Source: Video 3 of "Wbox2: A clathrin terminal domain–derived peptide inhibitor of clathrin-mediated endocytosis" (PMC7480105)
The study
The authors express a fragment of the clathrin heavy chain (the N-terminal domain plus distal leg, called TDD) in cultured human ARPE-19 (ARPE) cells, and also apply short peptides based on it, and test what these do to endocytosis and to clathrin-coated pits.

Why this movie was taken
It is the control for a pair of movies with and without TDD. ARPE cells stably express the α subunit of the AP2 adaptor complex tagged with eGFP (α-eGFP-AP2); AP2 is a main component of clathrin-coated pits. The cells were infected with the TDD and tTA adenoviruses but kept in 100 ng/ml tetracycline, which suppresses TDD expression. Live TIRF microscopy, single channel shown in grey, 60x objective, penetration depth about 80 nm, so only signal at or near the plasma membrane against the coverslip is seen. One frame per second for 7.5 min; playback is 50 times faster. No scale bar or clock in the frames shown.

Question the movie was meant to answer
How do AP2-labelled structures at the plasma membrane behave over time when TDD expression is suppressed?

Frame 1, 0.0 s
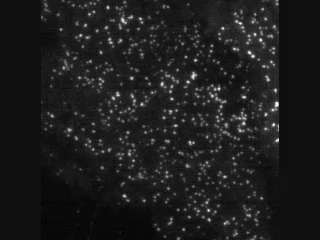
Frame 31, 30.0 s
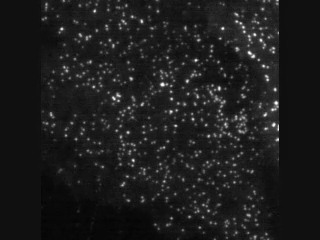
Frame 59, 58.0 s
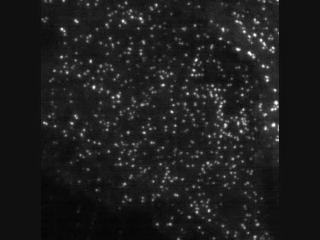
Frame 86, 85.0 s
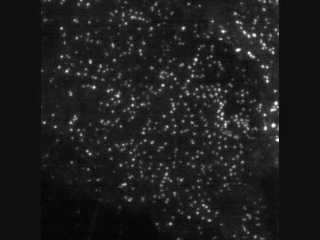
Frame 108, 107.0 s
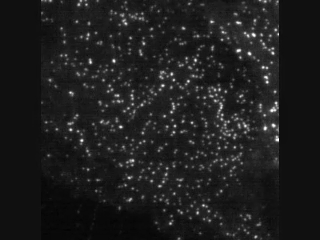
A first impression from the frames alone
Two cells in the same control field appear to run AP2 turnover in different modes. The adjacent region has a brighter diffuse AP2 signal and fewer, larger, brighter assemblies, many of which stay for minutes. The main cell has many small spots that are replaced within tens of seconds. The earlier notes treat the slow population as plaques or reused sites. They do not ask why it is concentrated in one probable cell. Possible causes are higher α-eGFP-AP2 expression, flatter or tighter adhesion, a spreading-cell state, or incomplete suppression of TDD in that cell. The last would matter because this is the tetracycline control, although the movie gives no direct sign of leaky TDD. Slow, bright coats do not by themselves mean inhibited endocytosis.

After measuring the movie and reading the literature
One control cell's coats turn over less
In one control movie, the visible strip of a neighbouring cell has a larger share of minutes-long clathrin-adaptor spots and fewer ordinary shorter-lived ones than the main cell; this is one cell of the two compared there, and the cause was not tested.

What could not be tested comes first. Only one strip of one neighbouring cell is in view, no marker shows why it differs, and the one other control movie that could repeat the contrast (V1, clathrin label) does not: 0.108 of spots in coats lasting at least 200 s, against 0.143 in its main cell.

Within Video 3 the difference is real. The neighbour's diffuse AP2 signal is 1.55 times higher and its spots scale with it, so spot-to-background ratios are almost equal. It has no clear excess of large spots and only slightly fewer per frame. After tracks are broken at deep dips, 46% of its spots at any moment belong to coats of at least 200 s, against 13.5% in the main cell (30 and 92 tracks). None of 171 overlapping main-cell patches reaches that share (maximum 29.5%), and it holds in both parts of the strip; the 120-s share is raised in both halves of the movie. Dimming the neighbour to match leaves 49.5%. Ordinary 30-120 s events start at 1.66 v 4.43 per 1000 px per minute, below all 171 patches.

Several measurements narrow this. Slow coats per area, 5.76 per 1000 px, are high but inside the main-cell range (up to 6.08); only the lower strip exceeds it. The raised share therefore owes much to missing ordinary events. At middle brightness lifetimes hardly differ, raw median lifetimes go the other way, and the main cell has slow coats too. 'Two modes' is too strong; the mixture differs.

Incomplete suppression of TDD fits part of this: a larger static share, fewer ordinary events and higher AP2 background are its reported signature. But TDD was undetectable by blot at 5 to 20 ng/ml tetracycline, and 100 was used; the TDD movie is more crowded. Without a stain I give it 8%. A direct effect of more tagged AP2 gets 15%, a measurement artefact 7%.

My choice, at 60%, is ordinary variation in the state of the cell, or of the part of it in view. Pits and plaques coexist on adherent surfaces, and integrin adhesion sets how many long-lived AP2 coats form. That these coats are plaques, and that the drifting strip belongs to a moving cell, is inferred.

Fig. 5A shows the bright neighbour without comment in the passages found; its kymograph crosses the main cell and the analysis is pooled. What is new is one example of a known kind.

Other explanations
(1) Higher tagged-AP2 level itself slows turnover: 0.15. For: the common 1.55x scale. Against: within the main cell background hardly predicts persistence (r = 0.20), though this is not a test of expression. Untested across cells. (2) Incomplete suppression of TDD: 0.08. For: overlaps the TDD signature - larger static share, low ordinary rate (1.66; V4 2.01/1.33), dimmer ordinary coats (22.4 v 29.6), raised AP2 background (1.55x; about 15 to 25 in Fig. 5D). Against: TDD undetectable at 5-20 ng/ml tetracycline in Fig. 2A (a population blot) and 100 was used here; V4 is more crowded (13.7-18.4 v 9.4 per 1000 px; different cells); spot/background ratio not lowered (V4 value depends on an unknown offset); dimness is at the edge of the main range (22.3-41.9), and the strip, at 34.6, is not dim. No TDD stain, so not excluded. (3) Residual tracking, overlap or border artefact as the whole cause: 0.07; dip splitting, dimming and patches speak against it, but the strip is about 16 px wide, the hand-drawn mask is fixed while the boundary moves, and it includes a spot-poor zone that lowers rates; leaving that zone out still gives 1.66 (upper) and 1.21 (strip). Uneven illumination could contribute to brightness, but not to persistence after dimming. (4) None of these: 0.10.

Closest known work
Nearest opened: PMC2731173: short-lived pits and long-lived brighter plaques coexist on the adherent surface, in proportions that depend on cell type. Same: two populations and the brightness-lifetime relation. Left as new: only one example of two neighbours of one line differing in that mix. PMC6148028 (opened): long-lived AP2 plaques depend on rigidity and alpha-v-beta-5 integrin; one figure shows an untransfected neighbour with only dynamic coats beside a transfected one, so a cell-wise contrast in one field is known under manipulation; here no deliberate difference between cells. PMC5511353 (opened): plaques respond to serum and N-WASP; no cell-by-cell comparison in passages read. PMC10225744 (not opened, abstract): fibronectin opposes flat lattices. PMC9131125 (not opened, abstract): cell-to-cell variability of internalisation by flow cytometry. PMC7480105 (source, opened in passages).

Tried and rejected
Raw Kaplan-Meier medians point the opposite way (25-28 v 45-48 s); raising the threshold to 10 gives 48 v 39 s, so they depend on detecting dim flickers. Unsplit long tracks: 48% (neighbour) and 58% (main) contain dips below 40%; dip-split tracks used instead. Amplitude matching before splitting showed no consistent difference (at 35-60 the neighbour was shorter-lived, >=120 s 0.222 v 0.318); after splitting the gap is mainly at high brightness. 'Brightness explains the share' rejected by dimming. 'Larger spots' rejected. A general free-edge effect not supported (4 tracks). Excess of <20 s tracks not kept (0.34 after dimming).

